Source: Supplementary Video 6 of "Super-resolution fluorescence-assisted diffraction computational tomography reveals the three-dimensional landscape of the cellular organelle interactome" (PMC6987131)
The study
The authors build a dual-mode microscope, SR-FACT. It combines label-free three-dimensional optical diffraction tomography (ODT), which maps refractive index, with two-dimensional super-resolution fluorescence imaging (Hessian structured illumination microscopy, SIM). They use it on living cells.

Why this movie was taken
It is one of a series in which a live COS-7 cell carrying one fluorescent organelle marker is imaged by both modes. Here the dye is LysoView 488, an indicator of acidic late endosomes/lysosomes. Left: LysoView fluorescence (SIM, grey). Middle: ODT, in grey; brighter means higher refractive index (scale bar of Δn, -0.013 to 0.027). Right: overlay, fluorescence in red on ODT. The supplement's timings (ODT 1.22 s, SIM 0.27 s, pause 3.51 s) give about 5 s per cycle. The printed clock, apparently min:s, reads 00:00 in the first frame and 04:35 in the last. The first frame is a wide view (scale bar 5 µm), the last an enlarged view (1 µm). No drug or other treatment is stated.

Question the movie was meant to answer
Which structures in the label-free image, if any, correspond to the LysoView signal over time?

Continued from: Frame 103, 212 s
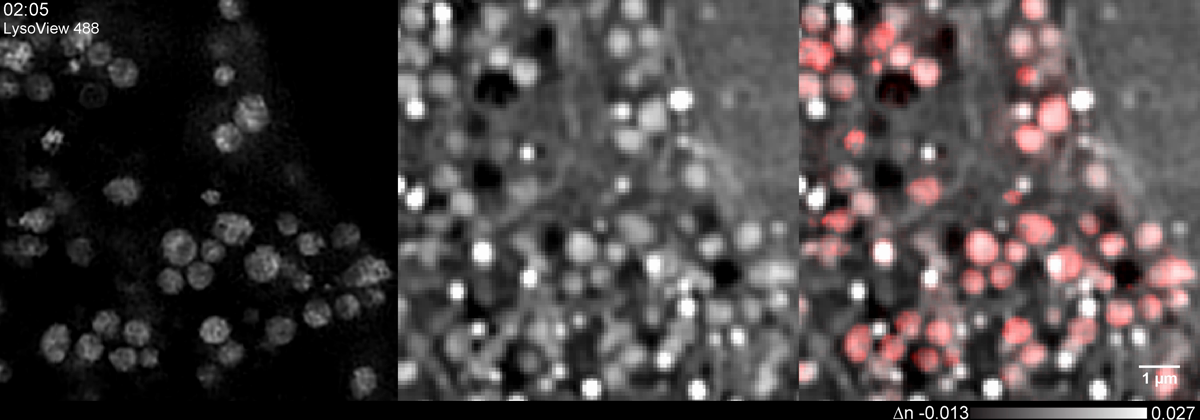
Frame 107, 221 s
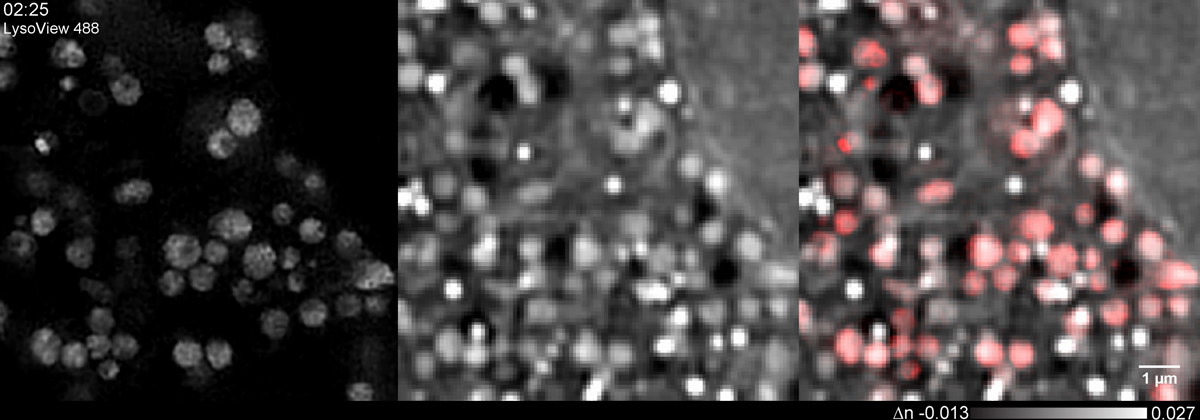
Lysosomes and the dense, probably lipid-droplet granules again change partners without merging. The granule lying over a large lysosome at the touching group's edge works to its rim by 02:15. A dense spot, probably the same granule, then sits in the gap among neighbouring lysosomes by 02:25, leaving the acidic body intact. A small acidic body beside another granule disappears by 02:15 while the granule stays; if this is the pair that joined at 01:50, its tethering was short-lived.

Below the group, two overlapping lysosomes resolve into separate, side-by-side bodies between 02:15 and 02:25, so their contact did not end in fusion. The group itself holds. The lone lysosome, probably the one that halted, elongates from 02:15 on with dye and body together, perhaps under motor pull or squeezing.

The uppermost vacuole stays dark and about 1 µm across, but its faint LysoView ring is lost from 02:10 to 02:20 and returns by 02:25. Such quick return favours the ring's source moving out of and back into the fluorescence plane over a change in acidity; it could be a lining or a separate smaller compartment. A second, unlabelled vacuole darkens across the adjoining lysosome, by swelling or focus.

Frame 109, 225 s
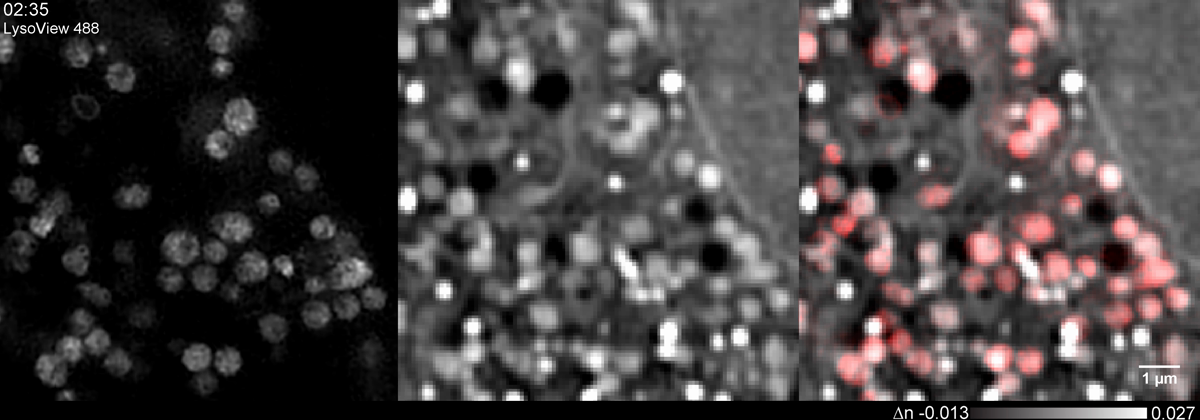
Watery vacuoles change more than the acidic pool over these 10 s of printed time. One beside a lysosome goes from faint to a sharply dark, round body nearly 1 µm across, and another below it also darkens, while their lumens stay unlabelled. Swelling is possible, but the neighbouring ringed vacuole pales meanwhile, so vertical movement or focus could account for much of this. Its LysoView ring still accompanies it but now sits off-centre, partly outside the dark lumen. That weakens the case for a labelled lining; a separate overlapping compartment, or movement between exposures, would fit too.

In the touching group, the dense spot becomes a short unlabelled rod by 02:35, probably granules lined up or blurred by moving, while a large lysosome shifts about 0.4 µm closer. The lysosomes remain separate. The lone lysosome stays put; a thin curved strand, perhaps a mitochondrion, now meets its end, so overlap may explain part of its earlier elongation.

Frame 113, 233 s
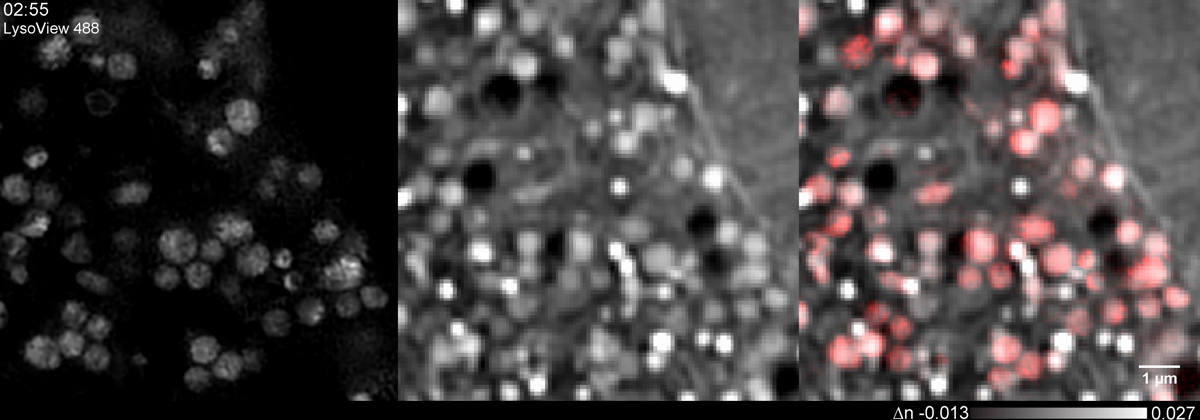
The watery vacuoles keep slipping in and out of view while the acidic bodies mostly hold. The large vacuole that had darkened by 02:35 fades at 02:45, returns at 02:50 and is faint again at 02:55. Such reversals favour vertical movement or focus over swelling and collapse, so swelling now looks a weaker explanation for its earlier darkening. Near the nucleus, one vacuole sharpens as its neighbour pales; both lumens remain largely unlabelled.

The faint LysoView ring stays with its vacuole, mostly inside the outline but slipping to its lower edge at 02:45. The ring looks narrower than the vacuole and off-centre, so it is not a simple lining seen at mid-height; a smaller attached or enclosed compartment, or a different depth of section, fits better.

Beside the touching group, the dense rod becomes a longer beaded chain, supporting aligned granules, probably lipid droplets. The elongated lone lysosome stays put, and the touching lysosomes remain separate.

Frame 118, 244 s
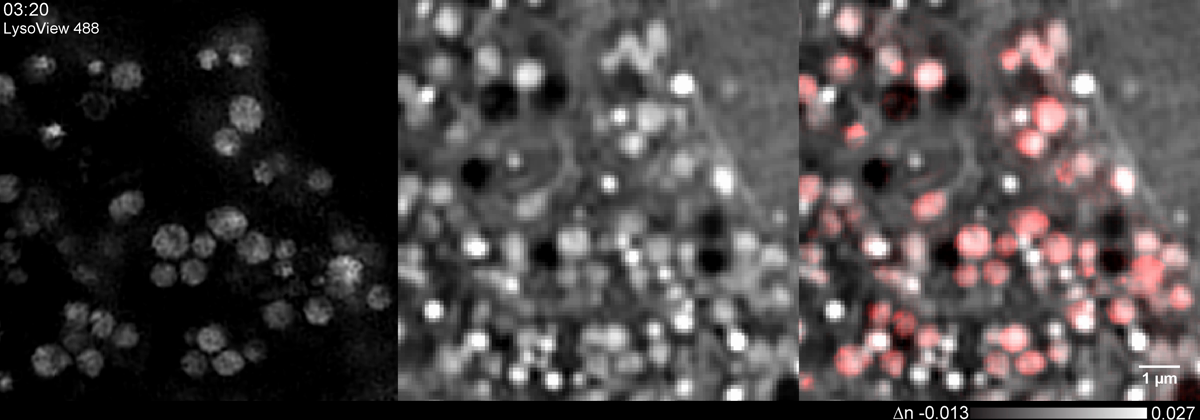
The dense, probably lipid-droplet granules change partners while the LysoView-positive groups mostly hold. Beside the touching group, the beaded chain shortens and breaks into separate granules by 03:20, confirming aligned bodies rather than one rod. Between the two lower lysosome groups, small granules gather around 03:00–03:05 into a tight, largely unlabelled cluster that lasts to 03:20 without visible coalescence. Nearby, another granule slips roughly 0.5 µm from between lysosomes onto a labelled body. The acidic bodies around it shuffle but stay distinct, so this looks like contact or overlap rather than uptake.

The lone elongated lysosome tilts beside a curved strand, perhaps a mitochondrion, dye and body together. Near the nucleus, neighbouring bodies form a zigzag only at 03:20, with partial LysoView overlap; a bent tubule or a row of touching organelles would look alike.

The ringed vacuole keeps its faint, off-centre ring as its unlabelled neighbour darkens. Beside the nucleus, darkness shifts between paired vacuoles, again fitting vertical movement or focus.

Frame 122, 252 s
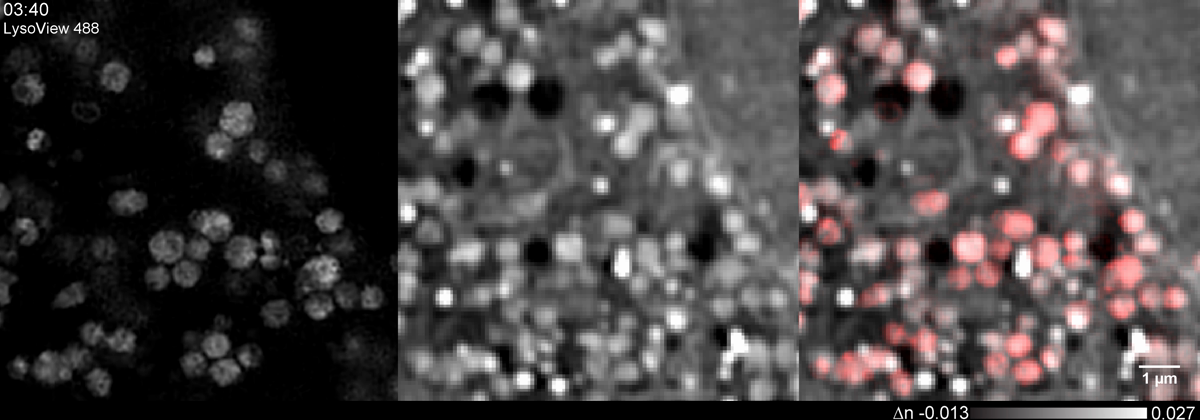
The acidic bodies near the nucleus now look like a crowded row of mobile organelles, weakening the bent-tubule reading. The zigzag becomes a bar at 03:25, separates into rounder bodies at 03:30, looks bar-like again at 03:35 and resolves into several round bodies by 03:40, some LysoView-positive. Movement during the tomographic exposure could have helped draw the zigzag.

The dense, probably lipid-droplet granules regroup meanwhile. Beside the touching group they repack by 03:35 into a short unlabelled rod, reversing the chain's earlier break-up. Near the lower nuclear edge, two granules draw together until their outlines join at 03:40; tight apposition or fusion would look alike.

On the far side from the nucleus, a lysosome beside a dense granule loses that contact between 03:35 and 03:40 and becomes teardrop-shaped, perhaps under motor pull. The lower lysosomes shift into a flatter row without clearly merging. The touching group holds, and the vacuole's faint ring remains off-centre.

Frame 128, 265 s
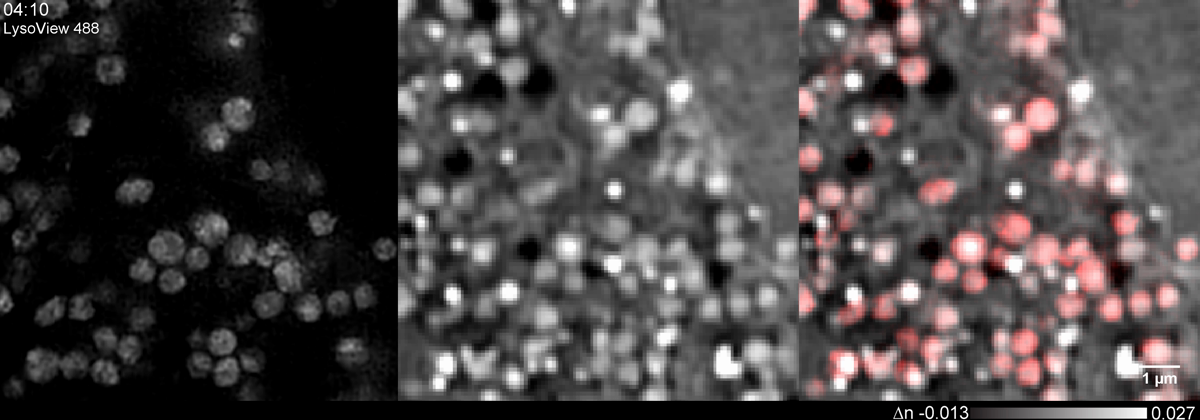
A small acidic lysosome and a dense, probably lipid-droplet granule begin to travel together. After local turning until 03:55, they move about 0.8 µm by 04:10 toward the underside of the ringed vacuole, staying roughly 0.5 µm apart. This shared path suggests tethering or a common track, though only three steps support it.

The faint LysoView ring shifts relative to its vacuole, from the lower edge at 03:40 to nearer the centre by 03:55 and then back down-left. This favours a smaller compartment inside, above or below the vacuole over a lining. By 04:10 the ring is gone while both neighbouring vacuoles look reduced together, so a focal or depth change is likelier than loss of acidity.

In the touching group, the dense rod tilts and is replaced by a compact granule by 04:10, again fitting rearranging granules. A dense centre grows clearer within the outline of the large lysosome there; an overlapping droplet or dense contents would look alike. Four lysosomes below keep their rosette, unmerged.

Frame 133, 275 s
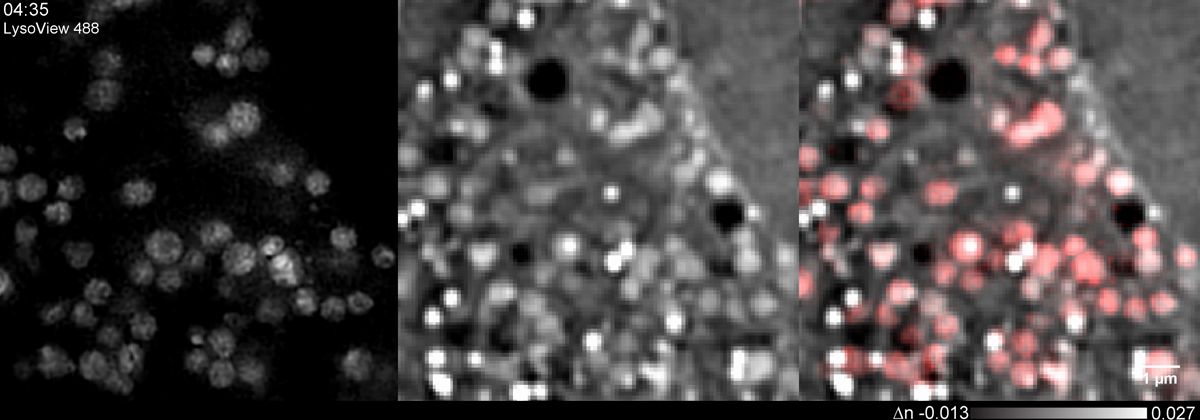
One acidic lysosome now meets a watery vacuole, giving the movie's best candidate for lysosome–vacuole fusion. At the ringed vacuole's site, a LysoView-positive body travels about 1.3 µm in from the side away from the nucleus between 04:15 and 04:25 and touches it. By 04:30 dye overlies the site, and the separate pale body and sharply dark lumen are replaced by one labelled body of lower index, still there at 04:35. Its total dye stays within about 10%, so nothing shows loss of label. Mixing of contents would fit, but so would an intact lysosome passing above or below the vacuole, and two time points cannot decide. The neighbouring vacuole grows rounder and darker and stays unlabelled; its outline gains only about a fifth in area, too little for it to have absorbed the whole lost vacuole, so slight swelling or focus is likelier. This is the same loss seen in the upper vacuole pair of the wide view.

The lysosome–granule pair stalls beneath this site, its granule fading. Another unlabelled vacuole sharpens by the nucleus as one below fades. The touching group holds. Across the movie, LysoView matches mainly round, intermediate-index bodies, with this low-index body a possible exception.

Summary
This COS-7 cell keeps acidic degradative organelles, probable lipid droplets, mitochondria and watery vacuoles as neighbouring but distinct compartments. V-ATPase is known to acidify lysosomes, trapping dyes such as LysoView; refractive index reports how concentrated the contents are. Most acidic bodies stayed clustered beside the nucleus from 00:00 to 04:35 (the movie shows this period twice, wide and then enlarged, linked by a zoom on the 00:20 image), with no clear trend in total signal. Mobility varied: a touching group largely held together, probably by tethering or crowding, while one outer lysosome jumped about 2 µm within 5 s at 00:45–00:50 and another ran about 2 µm away from the nucleus at 01:30–01:55 and then stopped. Such runs suggest motor-driven transport, as known for lysosomes on microtubules (PMC9452499). The dense granules, probably lipid droplets, repeatedly met and left lysosomes, and lined up into a rod around 02:35 that later broke up and re-formed. Vacuoles sharpened and faded, often reversibly, so depth changes explain much of this. Around 04:25–04:35, a lysosome met a vacuole in a possible, unproven fusion.

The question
The movie answers this mostly, but not completely. LysoView corresponds mainly to round bodies of intermediate refractive index, typically 0.4–0.8 µm across, with a median Δn of about 0.012 against about 0.001 at positions displaced by 1 µm. The match is already visible at 00:00 and is clearest in the enlarged views (the 00:20 still, 01:05 and 02:35). Co-movement makes it more than chance overlap: dye and body travelled together at 00:45–00:50 and 03:45–04:00 in the wide view and 01:30–01:55 in the enlarged view. The densest granules carry dye no more often than chance in this crowded region (26% against 24% at random positions in the enlarged view); in the study's LipidSpot movie of another cell, 79% of such granules were stained, against 19% at displaced positions, supporting lipid droplets. Dark vacuole lumens almost never hold dye, even when touching lysosomes. Exceptions remain: pale bodies with little dye, granules temporarily overlapping lysosomes, a ringed vacuole and the low-index labelled body at 04:30–04:35. Refractive index alone therefore does not identify a lysosome.

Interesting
1. A faint LysoView ring accompanied one vacuole on and off from about 01:10 to 04:05 (seen at 02:35; lost at 02:10–02:20 while the vacuole stayed dark), then a labelled low-index body replaced it at 04:30. This could be a dilute endolysosome fusing with a lysosome. Confidence is low, since stacking would look alike. Faster volumetric fluorescence with LAMP1 and a preloaded dextran could test for content mixing.

2. Dense granules repeatedly touched lysosomes; one pair moved about 0.8 µm together by 04:10. This could mean brief droplet–lysosome contacts, which are known sites of transfer in other systems (PMC8908909), or a shared track. I am confident of close apposition, but overall overlap is no greater than chance, so neither tethering nor lipid transfer is shown. A neutral-lipid dye with LAMP1, plus tracking against chance encounters and nocodazole, would help.

3. Lysosomes of similar refractive index differed in LysoView brightness, and the two were almost uncorrelated across bodies (mean r about 0.1). Contents and acidity may vary independently, which is plausible, but depth and dye loading confound it. Ratiometric pH imaging with three-dimensional index measurements, with and without bafilomycin, would separate these.

